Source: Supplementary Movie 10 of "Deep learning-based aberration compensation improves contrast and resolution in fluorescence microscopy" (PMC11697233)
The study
The authors develop a neural-network method meant to compensate computationally for optical aberrations in fluorescence image stacks, and test it on several microscopes and samples, including live C. elegans embryos.

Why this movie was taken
It compares raw and processed versions of one long recording of a live C. elegans embryo (strain SLS164, no treatment), imaged from the 2- or 4-cell stage by light-sheet microscopy (diSPIM, single view). Green is a GFP membrane marker (GFP::PH); magenta is an mCherry::histone H2B nuclear marker. Top row: raw data. Bottom row: the same data after three networks in sequence ('3-step DL'), designed to de-aberrate, deconvolve and make resolution more isotropic. Left column: maximum intensity projection (MIP), apparently of the nuclear channel only. Right column: a single XY slice labelled Z = 17.7 µm, both channels. Volumes were taken every 3 min; the printed clock runs from 0 to 450 min. Scale bar 5 µm.

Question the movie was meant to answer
How do nuclei and cell membranes appear in raw and in network-processed images, in projection and in one plane, as the embryo develops?

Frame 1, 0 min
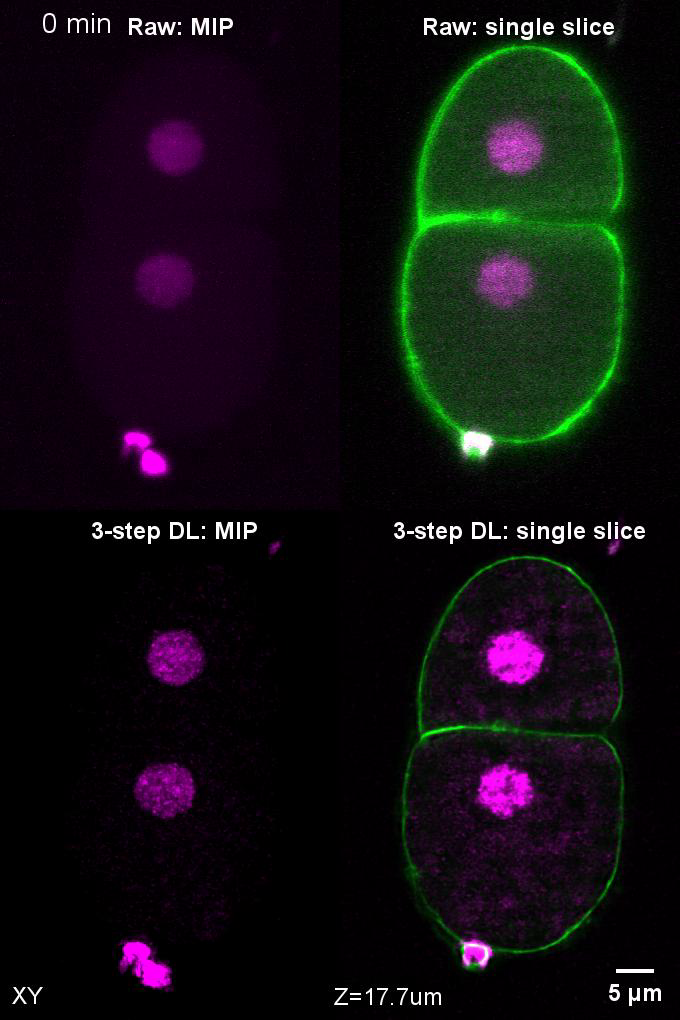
This is a two-cell *C. elegans* embryo, in which the zygote has already divided unequally into a larger anterior cell, AB, and a smaller posterior cell, P1. I take the larger cell as AB, and the compact, histone-bright bodies at its outer end support this: they are almost certainly polar bodies, the discarded meiotic chromosome sets that usually sit at the anterior pole. GFP::PH binds the lipid PI(4,5)P2 and outlines the plasma membranes, while mCherry::H2B marks chromatin.

Both cells are between divisions, or at most entering prophase. Each has one round nucleus about 7 to 8 µm across, with no metaphase plate or separating chromosomes, and a complete membrane partition shows that cytokinesis has finished. The nuclei look smooth in the raw data but granular after processing, so the grain could be early chromatin condensation or amplified noise.

In other work, early cycles alternate DNA synthesis and mitosis with almost no gap phases, running on maternal supplies without growth. AB normally divides about two minutes before P1, close to the 3-minute sampling here. The recording will test whether nuclei and membranes remain resolvable as cells become smaller, more numerous and more deeply stacked, probably through gastrulation and into morphogenesis.

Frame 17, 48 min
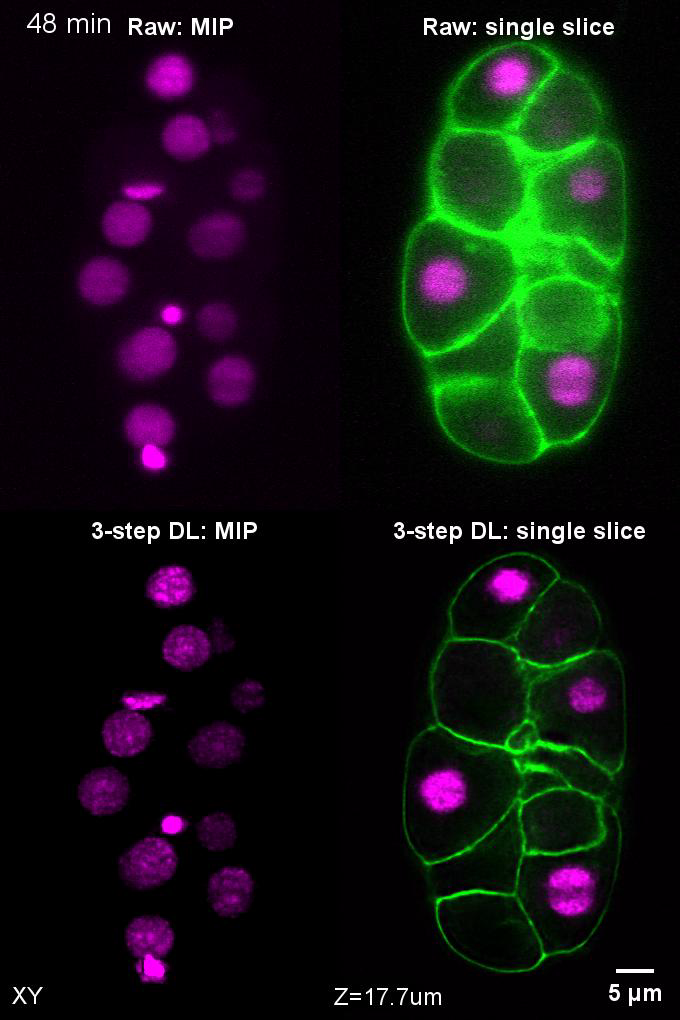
The embryo has cleaved from two to about fourteen cells without getting bigger, each lineage keeping its own clock. At 9 min AB was already pinching in two, its chromosomes separated, while P1 still held a metaphase plate, confirming the AB/P1 identities. Both AB daughters were in anaphase at 21 min; by 24 min EMS showed a plate and P2's large nucleus was condensing; a third AB round was finishing around 39 min. AB rounds thus recur about every 12 to 17 min, with P1 descendants lagging. In other work, unequal inheritance of cell-cycle regulators and slower replication explain the delay.

AB's spindle tilted within the confining eggshell, making the AB–P1 boundary oblique. This brings ABp and EMS to opposite sides, defining the dorsal–ventral axis.

The EMS daughters then divided one after the other on the presumed ventral side: a large mid-embryo cell, probably MS, held a plate at 42 min, and its posterior neighbour, probably E, was in anaphase at 45 min. At 48 min a posterior cell on the opposite flank is in metaphase, which fits C, the next to divide in other embryos. One polar body stayed at the anterior pole; the other followed AB's furrow inward and was probably engulfed, as reported elsewhere. Its chromatin remains compact. The processed slice also resolves crowded central membranes that blur together in the raw data.

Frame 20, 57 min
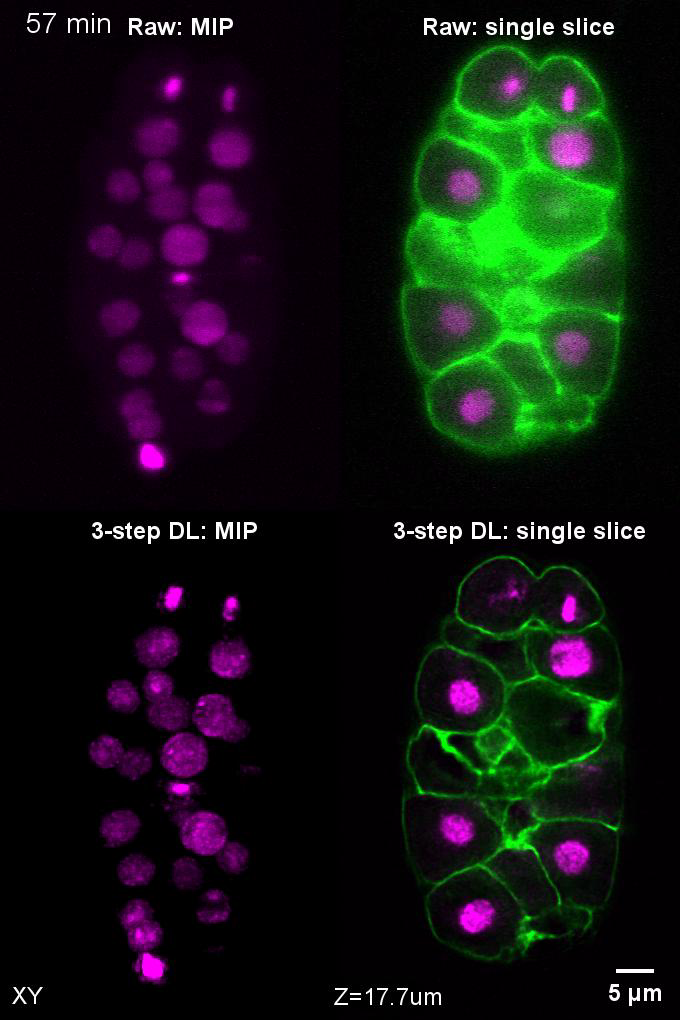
The anterior AB cells go through their fourth round together, about 15 min after the last, while other lineages keep their own schedules. Their H2B-marked chromatin coarsens into clumps by 51 min, visible in raw and processed data, so this is real prophase condensation. At 54 min many show paired anaphase plates, and by 57 min small, round daughter nuclei fill the anterior. Several larger nuclei stay in interphase throughout, presumably from slower P1-derived lineages. The cell in metaphase at 48 min has divided too.

The most posterior cell, probably the germline precursor P3, lags by about one frame: metaphase at 54 min, then separated chromatin and a deep furrow at 57 min. The two lobes look unequal, as expected if the smaller becomes P4 and the larger D. In other embryos, this completes the 24-cell stage, just before gastrulation begins. The internal polar body stays compact throughout, cycling with none of its neighbours.

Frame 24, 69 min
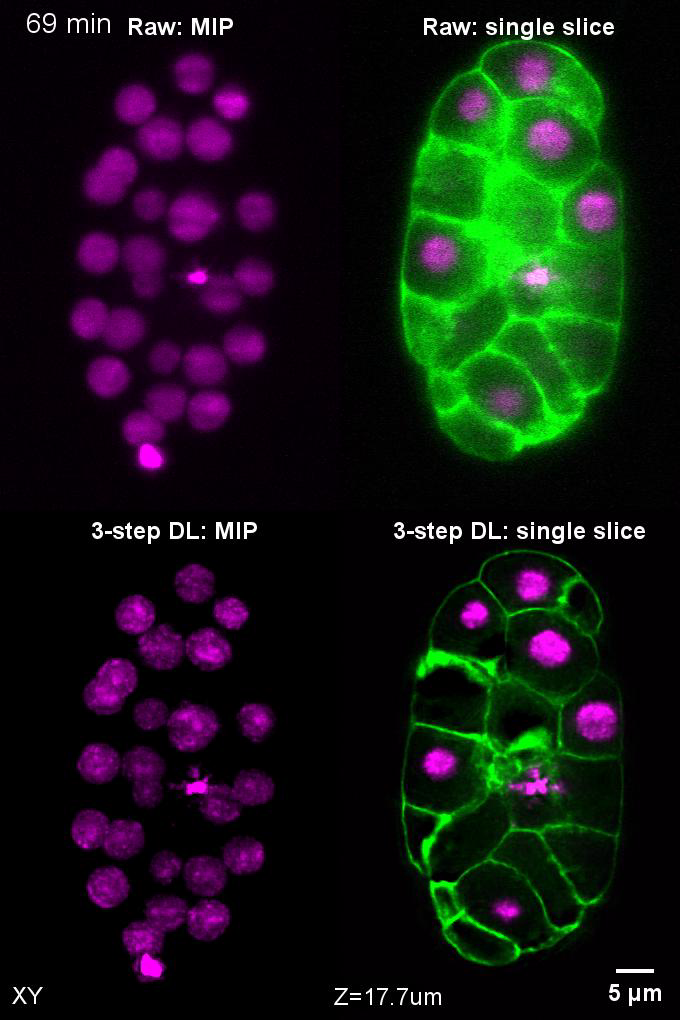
The two mid-embryo cells whose large nuclei stayed in interphase now take their turn to divide, while the AB cells rest between rounds. Both nuclei condense their H2B-marked chromatin into separate clumps at 63 min, in raw and processed data alike. Small elongated chromatin masses replace them at 66 min, and smaller round nuclei occupy the area by 69 min. They are probably MSa and MSp, whose paired division elsewhere takes the embryo from 24 to 26 cells; about 24 nuclei are distinguishable here, with some overlapping.

The AB nuclei swell and stay uncondensed 15 min after anaphase, when earlier rounds would have been dividing again, so their cycle is lengthening. In other embryos, slower DNA replication contributes to this.

The presumed P3 daughters re-form nuclei by 60 min, and the cleft between them closes as they flatten together, probably through cell adhesion after mitotic rounding. The internal polar body enters the slice, looking ragged mainly after processing, so fragmentation is uncertain. Internalisation of gut precursors is not yet identifiable.

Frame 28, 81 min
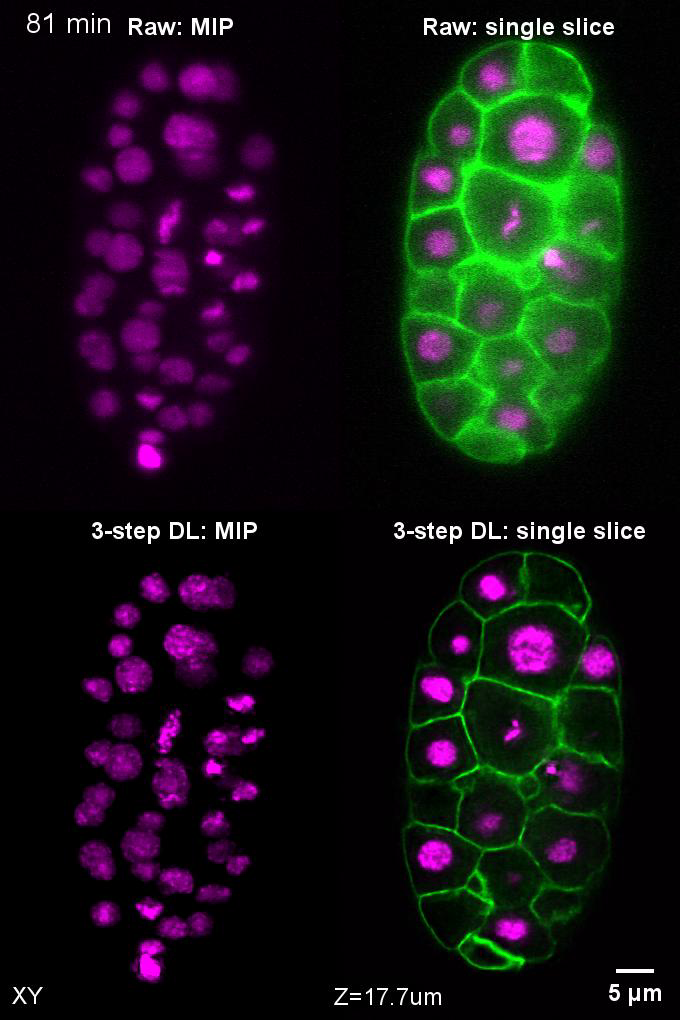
The AB cells enter their fifth round, about 24 min after the fourth, confirming that their cycle has slowed from roughly 15 min. Their nuclei stay round until 75 min, then the 78-min frame catches condensed chromatin, metaphase plates and clear anaphase pairs. By 81 min small, round nuclei line one flank while plates remain on the other, so the round is shared but staggered by about a frame, probably because sister lineages inherit slightly different timers. In other embryos this takes the count from 28 to 44.

Before that, at 72 min, two posterior-half cells formed plates, probably the C daughters (26 to 28 cells).

At 81 min a large cell ringed by others in this slice is in metaphase. Its position and late timing suggest a gut precursor, Ea or Ep, which elsewhere divide after moving inside, but one plane cannot prove internalisation. Large posterior nuclei remain in interphase or early prophase. The internal polar body is compact again, weakening the fragmentation idea.

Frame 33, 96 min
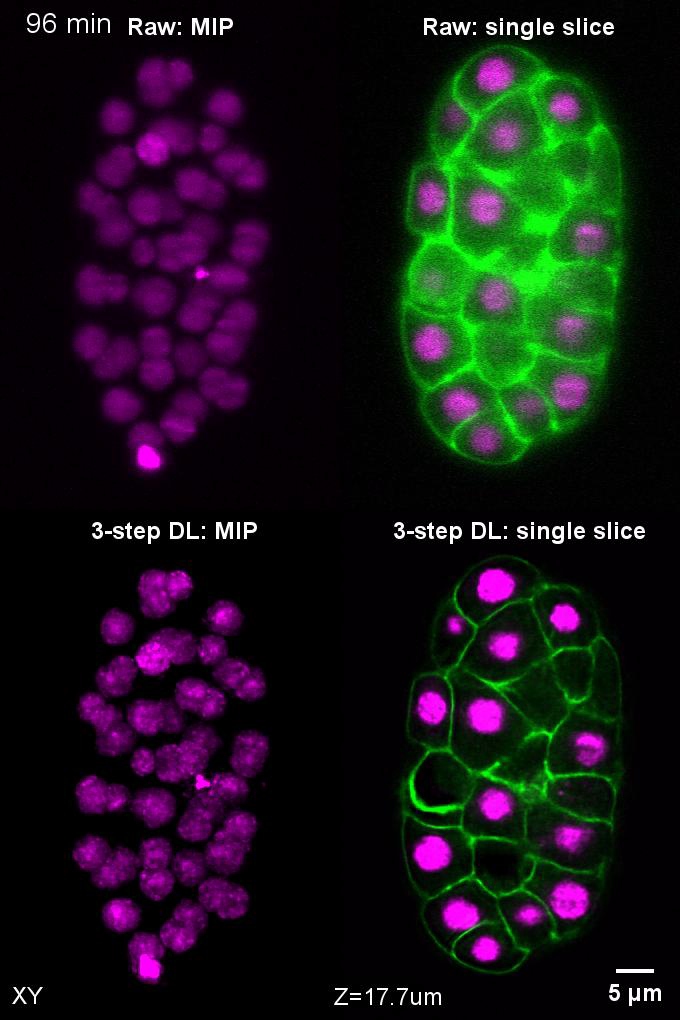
The probable gut precursors divide as a pair, one frame apart. The large cell in metaphase at 81 min gives way to a smaller round nucleus by 87 min; its posterior neighbour, already in prophase at 81 min, has a plate at 84 min, then smaller cell profiles replace it. Two large, enclosed neighbours dividing just after the AB round fit Ea and Ep, strengthening the gastrulation reading, though inward movement itself was not followed.

Another posterior cell, perhaps D, goes from scattered condensed chromosomes at 87 min to two masses at 90 min. Several mid-embryo cells divide at 90 to 93 min, about 25 min after the presumed MS daughters did, so probably their progeny. By 96 min nearly every nucleus is round and uncondensed, including those of AB.

The internal polar body's chromatin has shrunk, even in raw projections, to roughly 1 to 2 µm² from the 4 to 5 µm² it kept until 54 min, though depth also affects its brightness. This suggests breakdown; in other embryos an engulfed second polar body is reduced to a small, dim fragment about 90 min after internalisation (PMC11581207). Thick processed membrane crescents lack equally sharp raw counterparts, so I would not read them as membrane accumulation.

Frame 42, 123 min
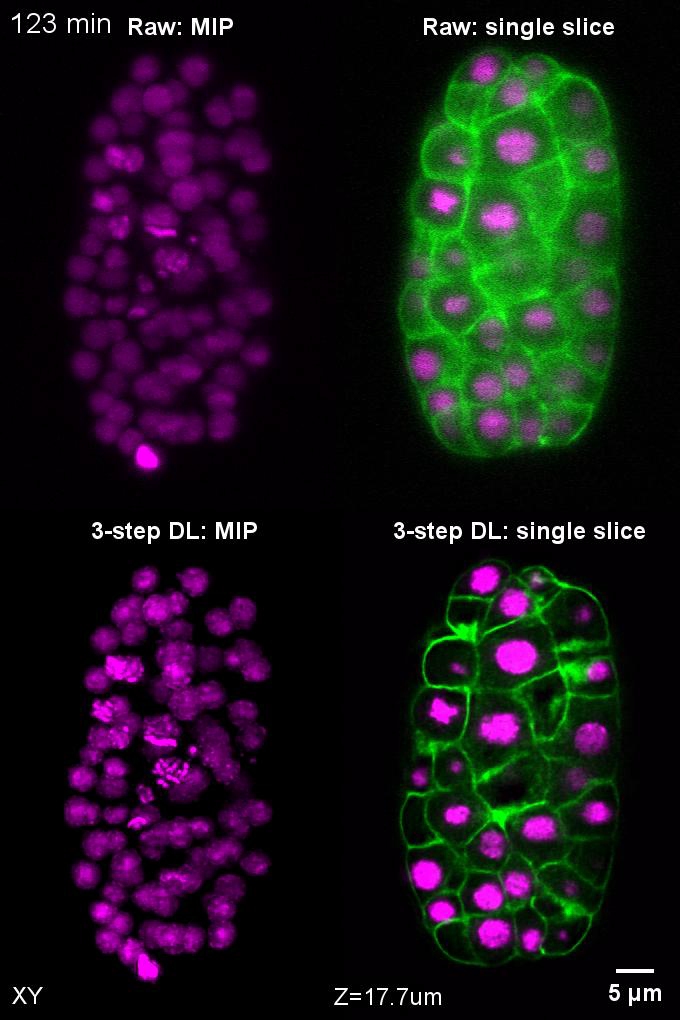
The AB descendants complete their sixth round, roughly 27 min after the fifth, so the cycle is still lengthening slightly. A lone mid-embryo plate at 102 min precedes many plates across the anterior half at 105 min; by 108 min small paired chromatin masses crowd that half, and by 114 min daughter nuclei are round again. Posterior cells also condense their chromosomes at 105 to 108 min, possibly C or D progeny.

A second, smaller wave runs along one flank: plates appear at 120 min, and the plate-bearing cell in the slice gives way to smaller cells by 123 min, while neighbours condense. These may be MS descendants, about 30 min after their previous division. Two large internal posterior-half cells stay in interphase throughout, plausibly E descendants on their slower cycle.

The internal polar body dwindles to a speck, supporting breakdown, while the external one persists. A membrane-filled cell at 102 min has no raw counterpart and vanishes by 105 min, so it is probably a processing artefact.

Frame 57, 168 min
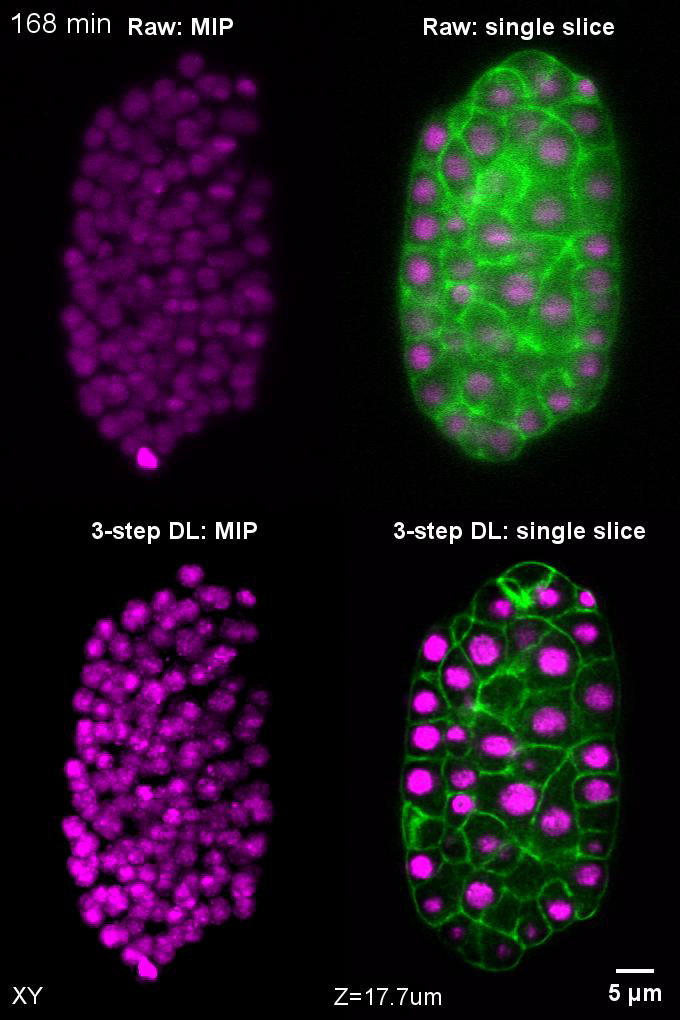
Two large internal posterior-half cells, plausibly gut precursors on their slow cycle, finally divide one frame apart. In the slice one is in anaphase at 126 min and its posterior neighbour is at a plate by 129 min, in raw data too; smaller nuclei replace them by 132 min. This is about 43 min after the presumed Ea and Ep divided, whereas AB needs about 33 min.

The AB descendants complete their seventh round about 33 min after the sixth, so their cycle keeps lengthening. Plates crowd the anterior half and mid-embryo at 138 to 141 min. They persist toward the posterior at 144 min, and by 153 min nearly all nuclei are round, smaller and densely packed. Elsewhere this round brings the embryo to nearly 200 cells.

Many plates lie across the long axis, so those cells divide along the anterior–posterior axis. In other work, Wnt signalling repeatedly orients such divisions and makes the daughters different.

Scattered cells divide off this schedule: an inner cell has a plate at 162 min, with small round nuclei there by 168 min. In the slice, evenly spaced small cells now line the flanks around larger internal nuclei, probably ectoderm over gut and mesoderm precursors, though lineage is untraced. A compact posterior nucleus, bright in raw data at 162 and 168 min, could be newly divided or dying.

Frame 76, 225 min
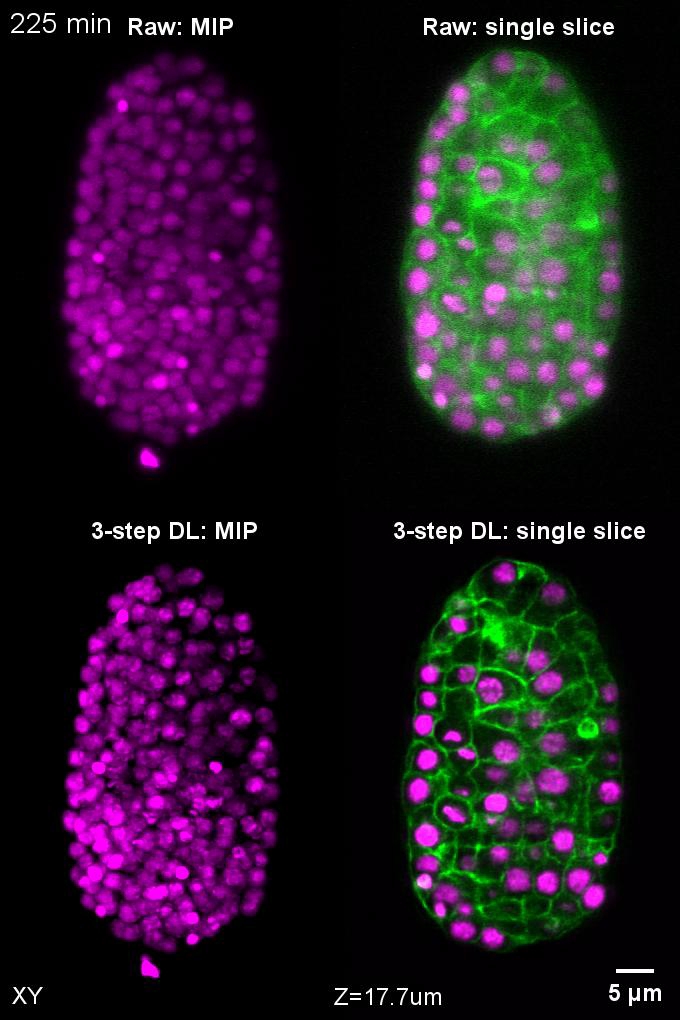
The AB descendants go through their eighth round, about 45 min after the seventh, so their cycle has stretched again. Plates crowd mid-embryo and one anterior flank at 186 min, most lying across the long axis, and by 198 min small round nuclei pack the anterior half. Elsewhere this brings the embryo to about 350 cells. Large internal cells of the posterior half follow, one after another: plates appear among them from 189 min, and the most posterior is in metaphase at 201 min and replaced by a small nucleus at 204 min. That is 65 to 75 min after the presumed gut precursors last divided, so they are plausibly E descendants. Scattered divisions continue: at 225 min a cell just beneath one flank's row of nuclei is in anaphase, and its neighbour has a plate.

The embryo's lumpy outline smooths into an oval by 207 min. Its anterior tip draws back about 3 µm while the polar body stays put, probably attached to the eggshell, leaving a gap. Cell rearrangement and tighter adhesion could explain this, but ventral enclosure is not identifiable.

Small, intensely H2B-bright bodies stand out by 216 to 225 min, in raw data too. One anterior body is also membrane-bright. They are probably the first apoptotic cells, which elsewhere appear around this age, though fresh daughter nuclei could mimic some.

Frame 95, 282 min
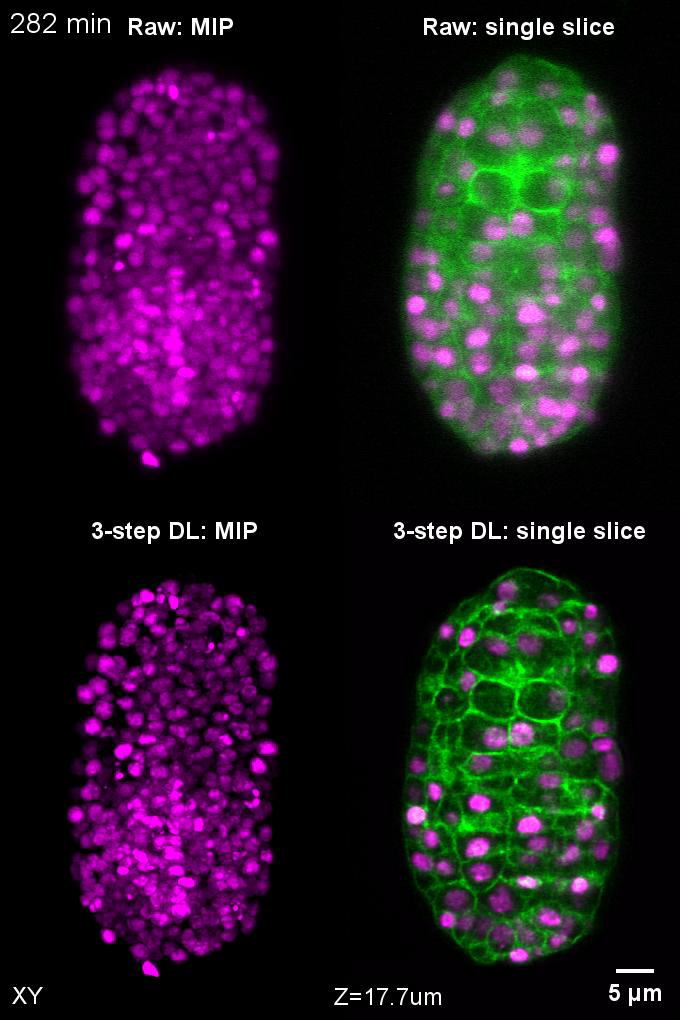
The embryo's anterior half keeps proliferating while most of the posterior surface stops, as expected when lineages leave the cell cycle to differentiate. Elongated, condensed chromatin bodies crowd the anterior half at 243 min, almost an hour after the AB round at 186 min, and give way to smaller, packed nuclei. This is probably a partial ninth AB round, with neuronal and pharyngeal precursors dividing. Larger nuclei lining the posterior flanks, clearest at 252 to 264 min, are probably epidermal.

Deep in the posterior third, a large cell outlined strongly by GFP::PH, even in raw data, is joined in the slice by a matching partner across the midline, clearly by 270 min. The pair could be the primordial germ cells Z2 and Z3, which may retain maternal GFP::PH, or gut cells. From about 255 min paired nuclei abut the midline just anterior and just posterior to this position, resembling the two rows of the polarising gut primordium.

The gap beside the polar body nearly closes, so the anterior tip's earlier retreat was not lasting. Small H2B-bright bodies persist, compatible with continuing apoptosis.

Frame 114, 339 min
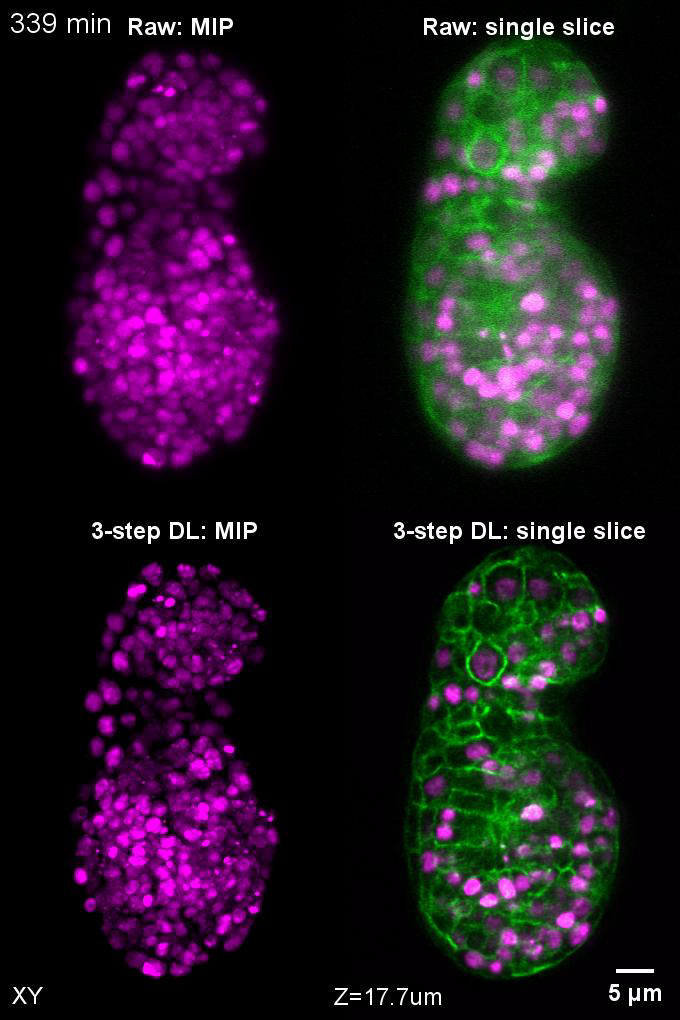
The embryo bends and starts to lengthen inside its eggshell, passing through roughly the bean and comma stages. One flank, presumably ventral, notches by 300 min, and the notch deepens steadily. By 339 min this waist has narrowed from about 25 to 18 µm, the embryo's long dimension has grown from about 53 to 56 µm, and the tail curls around the notch, while the opposite, presumably dorsal, flank stays smooth. In other work, circumferential actomyosin contraction in the epidermis squeezes the embryo longer; force and epidermal identity are not visible here.

In the broad anterior half, nuclei encircle a GFP::PH-rich centre by 312 min, with membranes converging on it like spokes. This is probably the pharyngeal primordium, whose cells polarise with their apices at the midline.

The large GFP::PH-outlined posterior pair stays undivided through 312 min, and one is still clear at 339 min, favouring germ cells Z2 and Z3. A nearby large tail cell shows condensed chromatin at 321 min, possibly a late gut division. H2B-bright fragments persist, compatible with continuing apoptosis.

